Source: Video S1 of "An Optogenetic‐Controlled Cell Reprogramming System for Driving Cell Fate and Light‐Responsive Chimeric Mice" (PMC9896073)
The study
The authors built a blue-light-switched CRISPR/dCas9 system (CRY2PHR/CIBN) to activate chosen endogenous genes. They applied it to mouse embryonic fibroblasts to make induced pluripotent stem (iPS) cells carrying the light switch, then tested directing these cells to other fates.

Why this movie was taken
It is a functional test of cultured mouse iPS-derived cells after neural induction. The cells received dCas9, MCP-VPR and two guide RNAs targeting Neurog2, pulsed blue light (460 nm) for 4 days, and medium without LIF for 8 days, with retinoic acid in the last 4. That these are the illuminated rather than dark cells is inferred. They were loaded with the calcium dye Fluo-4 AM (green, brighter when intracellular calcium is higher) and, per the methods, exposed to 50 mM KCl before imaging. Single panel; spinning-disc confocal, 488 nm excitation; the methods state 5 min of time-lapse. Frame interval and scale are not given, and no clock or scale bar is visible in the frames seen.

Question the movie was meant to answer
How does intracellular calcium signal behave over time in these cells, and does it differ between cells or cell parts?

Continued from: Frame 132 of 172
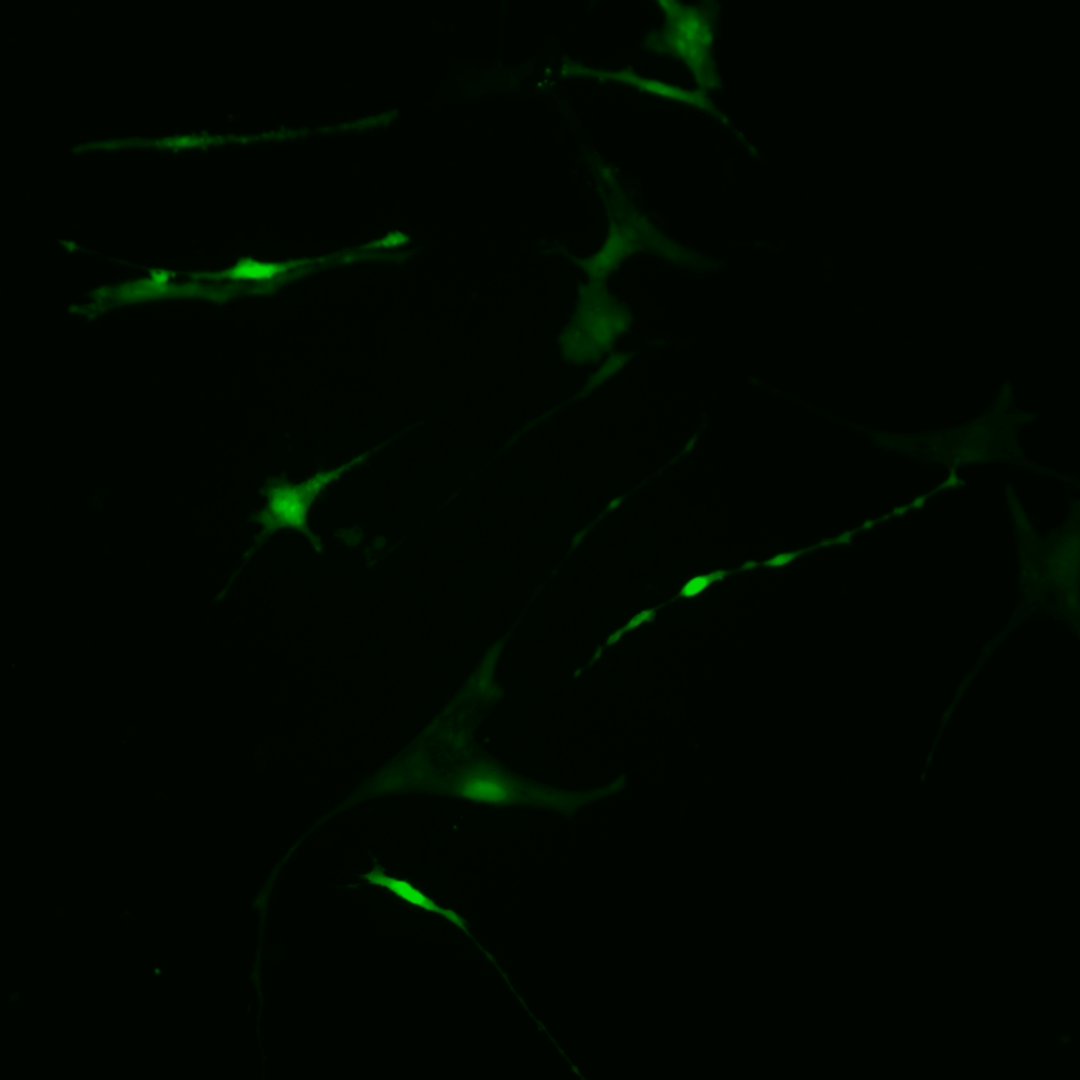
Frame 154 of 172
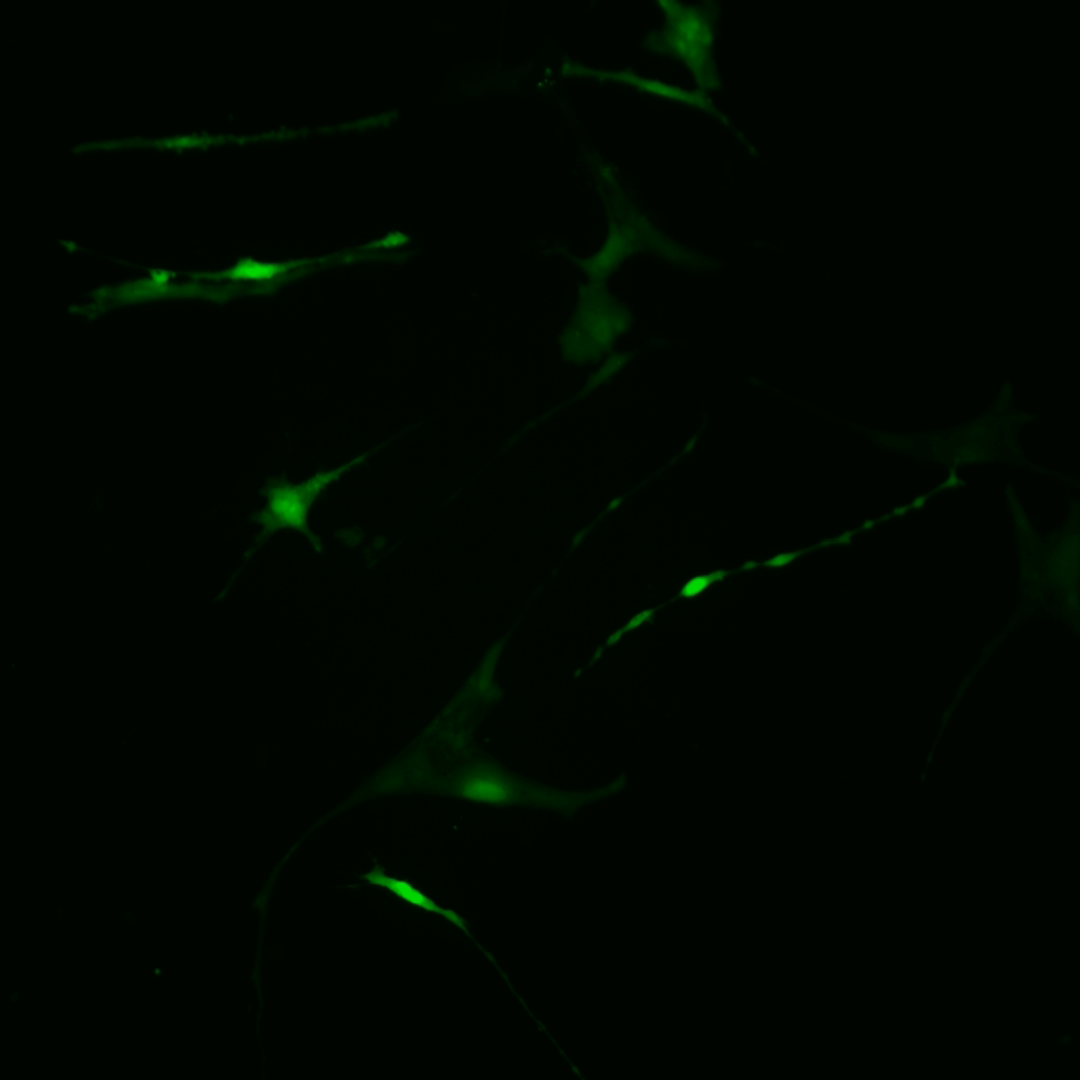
This is the quietest stretch so far: no soma makes a strong Fluo-4 rise over roughly another 40 s, if the movie spans 5 min, and the very thin cell that produced two transients stays at its floor. What remains is small and local. A segment of the right-hand edge cell's process brightens at frames 137 to 140, and the flat cell's narrow upper body gains about a tenth at frame 154. These could be weak calcium entry or release, but they are near the limit of what can be judged. The single bead that had brightened in the beaded cell's tail stays up until about frame 137 and then drops by a fifth over the next few images. A local calcium load or a passing clump of dye-filled cytoplasm could do this.

The star-shaped cell loses a further 10% or so and keeps its soma-to-process gradient, and the flat cell's oval region loses about 8%. Unconnected cells share losses of this size, so bleaching or dye loss explains them as well as falling calcium does. Without a pre-KCl baseline, the present level could be either a maintained elevation or rest. Bead positions hold, although the bumps on the bipolar cell continue to shift.

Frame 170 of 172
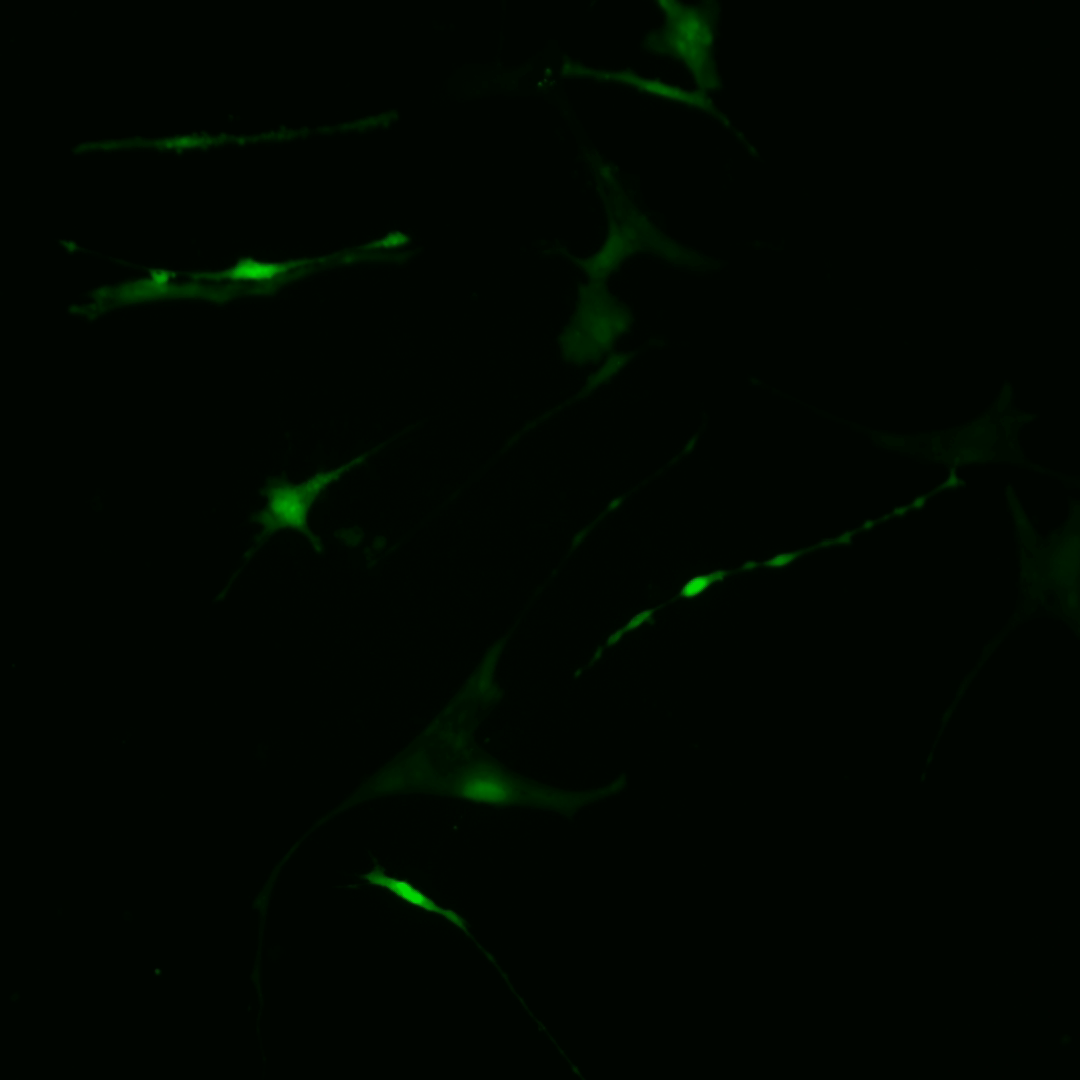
The recording does not end in silence. The very thin, dim cell near the bipolar cell makes a third transient, peaking at frame 161 about 60% above its floor and over within two further images. Its three peaks are 28 and then 36 frames apart, about 50 and 63 s if the movie spans 5 min, so it repeats slowly and not quite regularly. The right-hand edge cell's process also flashes at frame 159, by about half and in a single image, as it had done earlier. By frame 170 both are back down, and the star-shaped cell and the flat cell's oval region have faded by only another 7 to 8%.

Across the movie, calcium handling therefore differed between cells and between their parts. The branched, star-shaped and uppermost cells made slow early rises with different peak times, while fine processes and a few cells made short transients that recurred until near the end. This argues against one synchronized network. Slow rises fit depolarization-driven entry followed by clearance, and the brief local events fit intermittent channel opening or store release; proliferating as well as differentiating neural stem cells make spontaneous transients [PMC5671755]. Without a pre-KCl baseline or a channel blocker, the recording shows living, calcium-regulating cells rather than proving neuronal excitability.

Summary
These neurally induced cells keep calcium low by pumping, exchanging and storing what enters. In excitable cells, 50 mM KCl depolarizes the membrane and opens voltage-gated channels, so Fluo-4 reports entry and release against clearance. Times assume 172 frames span 5 min; the file holds only 72 distinct images, about one every 4 s.

First came slow rises with different timing. The branched cell's centre gained about 75% and peaked at frame 20 (33 s), the uppermost soma near frame 35 (59 s) and the star-shaped cell at frames 44 to 47 (75 to 80 s), nearly saturating the display. The star's upper process roughly doubled, then lost over 40% by frame 56 (96 s), so clearance had probably overtaken a weakening influx. The large flat cell rose and then fell more gradually.

Brief transients began early and recurred nearly to the end: in the right-hand flat cell (frames 23 and 42 to 61), the edge cell's process (37, 58 to 63, 159), the flat cell's long process (66), the bipolar cell below the uppermost soma (87 to 89) and a very thin neighbour (97, 125, 161). Most somata meanwhile faded, which bleaching, dye loss or defocus could partly explain. No resting baseline was recorded, and KCl was not seen arriving.

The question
Largely yes for timing and differences. Calcium signal changes both slowly and in brief, recoverable transients, and cells differ in peak time, duration and repetition. Several slow rises overlap in the first 50 frames, so they may share a cause, but later transients mostly occur in one cell or process at a time. Cell parts differ too: single processes flash while the rest of the cell does not, the bipolar cell's left arm peaked one image before its soma, and the star-shaped soma stayed brighter than its processes. The flat cell's oval region and cytoplasm ended with similar losses, a little over half. Saturation, focus and uneven dye loading limit comparison, and spikes shorter than about 4 s could be missed. Without a baseline or dark control, neuronal excitability remains unproven.

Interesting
1. One very thin, dim cell made three transients, about 50 and 63 s apart, after most cells had gone quiet. Repetition under presumed steady KCl suggests store release and refilling, or intermittent channel opening. The events are clear; their cause is not. Spontaneous transients in differentiating human midbrain neural cells depend on both external calcium and stores [PMC5671755], so calcium-free medium, store depletion and channel blockers, each with Tuj1 and GFAP staining afterwards, would separate the causes.

2. In the bipolar cell, calcium rose first in the left arm (frame 87) and then peaked in the soma (frame 89), and the thin neighbour rose at frame 97. Spread within the cell is likely; passage to the neighbour is a guess. Faster imaging with a gap-junction blocker would test both.

3. The small spindle-shaped body below the branched cell's lower lobe drew away from it: a cleft was already opening by frame 42, and the body became longer and narrower while its Fluo-4 rose about 25% between frames 42 and 89. Calcium-dependent contraction is possible, but thickening alone could concentrate the dye; my confidence in the cause is low. A membrane marker, with and without a myosin inhibitor, would tell.

